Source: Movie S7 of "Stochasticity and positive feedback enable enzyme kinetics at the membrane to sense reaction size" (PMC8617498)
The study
The authors reconstitute membrane-acting signalling enzymes without cells, on flat supported lipid bilayers on glass. Chromium lines divide part of the bilayer into small corrals. Lipids diffuse within a corral but cannot cross the lines, and all regions share the same solution above. The authors ask how membrane area and enzyme design relate to reaction kinetics.

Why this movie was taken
It tests an engineered enzyme, the phosphatase domain of OCRL fused to the PI(4)P-binding domain of DrrA, used at 100 pM. OCRL converts the lipid PI(4,5)P2 to PI(4)P; the fusion lets the enzyme bind its own product, a design meant to add positive feedback. The greyscale signal is 20 nM Cy3-DrrA, a fluorescent sensor that binds PI(4)P, the product, imaged at the membrane by TIRF. Left: grid of 5 × 5 µm corrals, separated by the chromium lines. Right: unrestricted (free) bilayer in the same field. The printed clock, apparently min:s, runs from 00:00 to 09:50, about 10 s per frame. Scale bar 10 µm.

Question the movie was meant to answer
How does product signal change over time in the corrals and in the free bilayer, and do the two regions compare or differ?

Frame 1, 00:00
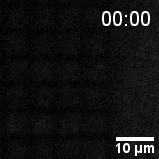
The membrane starts with little PI(4)P, so its PI(4,5)P2 substrate is probably still largely unconverted. Cy3-DrrA is faint in both regions: the corrals show only as dim squares between darker chromium lines, and the free bilayer is already about 1.4 times as bright as they are. The residue could be a trace of product, weak nonspecific binding, or sensor in solution within the TIRF field, and the dark lines may blur into the corrals and dim them, so this first difference need not mean more product.

OCRL is a lipid 5-phosphatase that removes one phosphate from PI(4,5)P2, leaving PI(4)P. The fused DrrA domain, from a *Legionella* effector, binds PI(4)P tightly. Each product lipid is therefore a potential docking site, which should hold the enzyme on the membrane longer and speed further conversion; other work describes DrrA-OCRL as having positive feedback through PI(4)P recognition [PMC9470164]. The sensor recognises the same lipid, so its signal reports product, not enzyme, and it may compete for those sites.

At 100 pM, probably few enzymes land on a 25 µm² corral at a time. Each corral keeps its lipids, while enzyme can still exchange through the shared solution; in the free bilayer, product and bound enzyme can also spread sideways. The experiment asks whether this confinement alters reaction speed, and whether chance early binding, amplified by feedback, makes corrals diverge from one another. Nothing in this frame yet distinguishes the regions kinetically.

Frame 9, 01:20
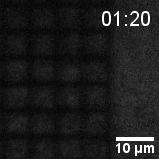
The enzyme has probably begun turning PI(4,5)P2 into PI(4)P across the whole membrane: Cy3-DrrA recruitment climbs from the first frames and has nearly doubled in both regions, so the corrals now stand out from the chromium lines. The signal is still low, consistent with a slow early phase in which little product exists to retain the fusion enzyme. Feedback cannot be inferred yet, since ordinary catalysis or gradual sensor binding could also give such a rise.

The free bilayer is about one and a half times as bright as the corrals, nearly the same ratio as in the first frames, and it has gained roughly 1.7 times as much signal. Product may be accumulating faster there, perhaps because an enzyme bound to PI(4)P can roam into fresh substrate, whereas confinement limits each landing to one corral's lipids. Uneven illumination or blur from the dark lines would also keep a constant ratio, so the lead is not yet proof. Among corrals, brightness differs only slightly and every one has risen, so early chance binding has not visibly set them apart. The free bilayer rises fairly evenly, without a distinct patch of product.

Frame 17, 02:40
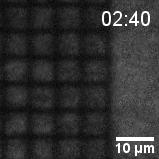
Conversion is speeding up in both regions. Cy3-DrrA binding gains about twice as much signal per second as it did in the first 80 seconds, on the free bilayer and in the corrals alike. A simple enzyme working down its substrate should start at its fastest and slow, so this acceleration fits product that recruits more enzyme, although slow sensor equilibration or enzyme still arriving from solution could contribute.

The absolute gap between free bilayer and corrals has widened, but their ratio stays near 1.6, as a fixed illumination or blur difference would also produce. Faster conversion on free membrane is therefore possible here, not demonstrated.

The free side stays nearly even up to its border with the grid, with no spreading front, as expected if lipids and bound enzyme mix faster than conversion proceeds. There, PI(4)P made by one enzyme can help retain others and a docked enzyme can keep meeting fresh substrate; in a corral, both benefits probably end at the chromium lines.

Corrals differ only slightly, some on the far side from the free bilayer being a little brighter, and these differences partly fluctuate. Chance binding has not produced clear winners.

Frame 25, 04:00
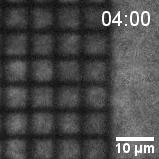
The corrals are still accelerating while the free bilayer has reached its fastest phase. Cy3-DrrA signal on free membrane now grows at almost the same rate as over the previous 80 seconds, whereas the corrals gain signal about one and a half times faster than before. Neither region has reached a plateau, so substrate has probably not run out in either.

In proportion the corrals have grown more, about 1.7-fold against 1.5-fold, and the free bilayer's lead has shrunk from about 1.6 to 1.4 times. A fixed illumination or blur difference cannot change that ratio, so the two regions are at different stages of the same reaction, with the free membrane probably closer to running down its PI(4,5)P2. The rising rate inside corrals again fits product retaining more enzyme.

Every corral rises and all remain dimmer than the free bilayer. The slightly brighter ones sit mainly on the side far from it, which could reflect uneven illumination. Probably each corral receives enough enzyme visits from the shared solution to average out chance, so product-binding feedback, if it acts, has not turned early differences into distinct fast and slow corrals.

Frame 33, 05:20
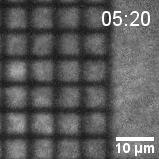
The free bilayer leaves its rising phase while the corrals are still converting PI(4,5)P2. Cy3-DrrA on free membrane gained a further tenth or so after 04:00, then stopped rising fairly abruptly at about 04:30, whereas every corral kept brightening at nearly its earlier speed and is now about 1.4 times brighter than at 04:00. The free lead has shrunk to about 1.1 times, and the brightest corrals match or slightly exceed the free membrane. A fixed illumination or blur difference cannot make one region stall while the other climbs, so the free membrane really has reacted ahead.

Substrate depletion probably explains the stop; a reaction that is fastest near its middle and ends sharply is what product-retained enzyme should give, since most enzyme is docked when the last substrate goes. Sensor saturation could contribute. Corrals probably lag because enzyme retained by its product cannot carry activity across the chromium lines, so each depends more on fresh landings from solution.

The corrals rise together. Individual ones brighten briefly and then fall back, so chance has still not made stable winners.

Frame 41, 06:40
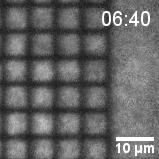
The corrals finish catching up with a free bilayer that has already stopped reacting. Cy3-DrrA binding on free membrane holds level, with no sign of slipping, while every corral rises a little further, about 15% on average, until roughly 06:10 to 06:20 and then levels off too. Confinement therefore delayed conversion rather than stopping it: each corral has probably run down its own PI(4,5)P2, with product retaining enzyme only inside its borders.

About half the corrals, mostly those farther from the free bilayer, now look brighter than it, while those beside it stay somewhat dimmer than the membrane just across the line. Uneven illumination combined with blur from the dark lines probably explains much of this pattern, rather than extra PI(4)P. Bleaching of sensor on the earlier-finishing free membrane is an unlikely cause, because that signal does not fall.

Single corrals still flicker up and down from one frame to the next. With no opposing kinase mentioned, PI(4)P should not be lost, so the flicker probably reflects sensor exchange or imaging noise, not bursts of catalysis. No corral has been left behind.

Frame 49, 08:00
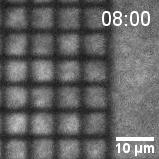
Both regions sit at their endpoint throughout these 80 seconds, the corrals having completed their catch-up shortly before the interval began. Cy3-DrrA binding shows no sustained rise or fall in either region, and the average corral matches the free bilayer. Most PI(4,5)P2 has probably become PI(4)P, and enzyme still docked on its product has little left to act on. Sensor saturation, or bleaching offset by fresh sensor, could also hold the signal flat, so the plateau does not prove complete conversion.

Individual corrals still brighten and dim by a few percent between frames without a lasting trend, and equally small patches of free membrane do nearly the same. Because this persists after net product gain has stopped, it weakens any reading of earlier flicker as bursts of catalysis.

Corrals far from the free bilayer tend to stay brighter than those beside it. At a plateau, such differences probably reflect illumination or lipid and sensor density, not reaction speed. Confinement therefore seems to have changed when conversion finished, with no corral visibly left unreacted.

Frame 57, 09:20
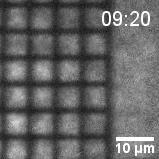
The system has not visibly changed: the corrals and the free bilayer both hold their plateau of Cy3-DrrA binding for another 80 seconds. Individual corrals waver without a lasting trend, and those far from the free bilayer mostly stay brightest, as expected from a standing difference in illumination or in lipid and sensor density. The longer plateau strengthens the reading that net PI(4)P production has ended, probably because little PI(4,5)P2 remains, though sensor saturation is still possible.

Across the movie, the free bilayer levelled off first, at about 04:30, and the corrals reached a similar signal at about 06:15. Both first sped up and then stopped rather sharply. This fits an enzyme that its product retains on the membrane: on free membrane it can keep roaming into fresh substrate, whereas each corral probably depends more on new landings from solution. That mechanism remains an inference, because this movie shows neither the enzyme itself nor OCRL lacking the PI(4)P-binding domain. Feedback, if it drives the acceleration, has not made any single corral run visibly ahead of the others.

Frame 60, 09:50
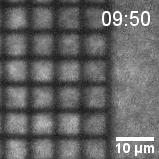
The system stays at its endpoint: Cy3-DrrA binding holds level in the corrals and on the free bilayer for these last 30 seconds, so net PI(4)P production has probably ended in both. Two corrals far from the free bilayer carry a bright patch at 09:30 that has faded by the end. Lipids in fluid supported bilayers typically mix across 5 µm within several seconds, so such patches are more likely sensor fluctuation or imaging noise than local product.

Over the whole movie, the free bilayer led: it reached half of its final signal at about 02:45, the corrals at about 03:40, all within some 15 seconds of one another. Confinement therefore delays conversion without splitting the corrals into reacted and unreacted ones, and the brighter corrals were not the earlier ones. In the study's companion movie of OCRL phosphatase without the DrrA domain, at 500 times this dose, both regions rise in step and slow from the start. That contrast supports product binding as the cause of both the acceleration and the free bilayer's lead, though the different enzyme dose leaves room for an effect of enzyme number alone.

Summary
The fusion enzyme removes a phosphate from PI(4,5)P2, and its DrrA domain can then hold it on the PI(4)P it has made, so conversion should promote further conversion. Cy3-DrrA reports that product, not the enzyme. At 00:00 the membrane recruits little sensor. Product then accumulates at a rising rate: the rate roughly doubles on the free bilayer by 02:40 and roughly triples in the corrals by 04:00. The free bilayer is about 1.6 times brighter than the corrals up to 02:40; it stops rising at about 04:30, while every corral keeps climbing until about 06:15. Both regions then hold level to 09:50 at a similar average signal. Substrate has probably run low by then, although sensor saturation could also flatten the signal. Confinement therefore delayed the reaction without blocking it. Probably, enzyme held by product on free membrane keeps meeting fresh substrate, whereas each corral depends more on its own landings from solution.

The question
Product signal follows an S-shaped course in both regions, with the free bilayer ahead. It reaches half of its final signal at about 02:45 and the corrals at about 03:40, and the lag grows to about 75 seconds by the 90% point. Brightness at 02:40 alone does not prove this, because a fixed illumination or blur difference would give a constant ratio; the ratio falling after 02:40, the stall at 04:30 and the catch-up at 05:20 do. The movie answers the kinetic comparison clearly, but the cause only partly. In the companion movie of OCRL phosphatase without the DrrA domain (50 nM), the two regions rise in step with half-times of about 80 seconds and no acceleration. That supports product binding as the cause of the lag, although the enzyme dose was 500 times higher there. Other work describes DrrA-OCRL as having positive feedback through PI(4)P recognition [PMC9470164].

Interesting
1. The corrals lag together, reaching half-signal within about 15 seconds of their mean. In the companion movie of the kinase PIP5K, half-times among corrals spread over more than two minutes, so scatter would have been visible here. Many visits per corral may average out chance even though the mean is slowed. I am fairly sure the spread is small. Single-molecule tracking of labelled enzyme, lower doses and other corral sizes would test this.

2. Corrals far from the free bilayer end brighter than it, while those beside it end somewhat dimmer than the membrane across the line (08:00, 09:50). The brighter corrals did not react earlier, so this is probably illumination, blur or sensor density, not reaction speed. I have low confidence in a biological cause. A uniform lipid dye for flat-field correction, and adding excess enzyme at the end, would help.

3. Free membrane converts evenly, with no spreading front. Diffusion probably mixes product and enzyme faster than they react; I am fairly confident, within this small field. A wider field, less fluid lipids or less enzyme could reveal patches.

4. At 500 times less enzyme than OCRL alone, the fusion took only two to three times longer to reach half-signal. If the two membranes held similar substrate, retention by product makes each enzyme far more productive; matched doses and lipids would test this.

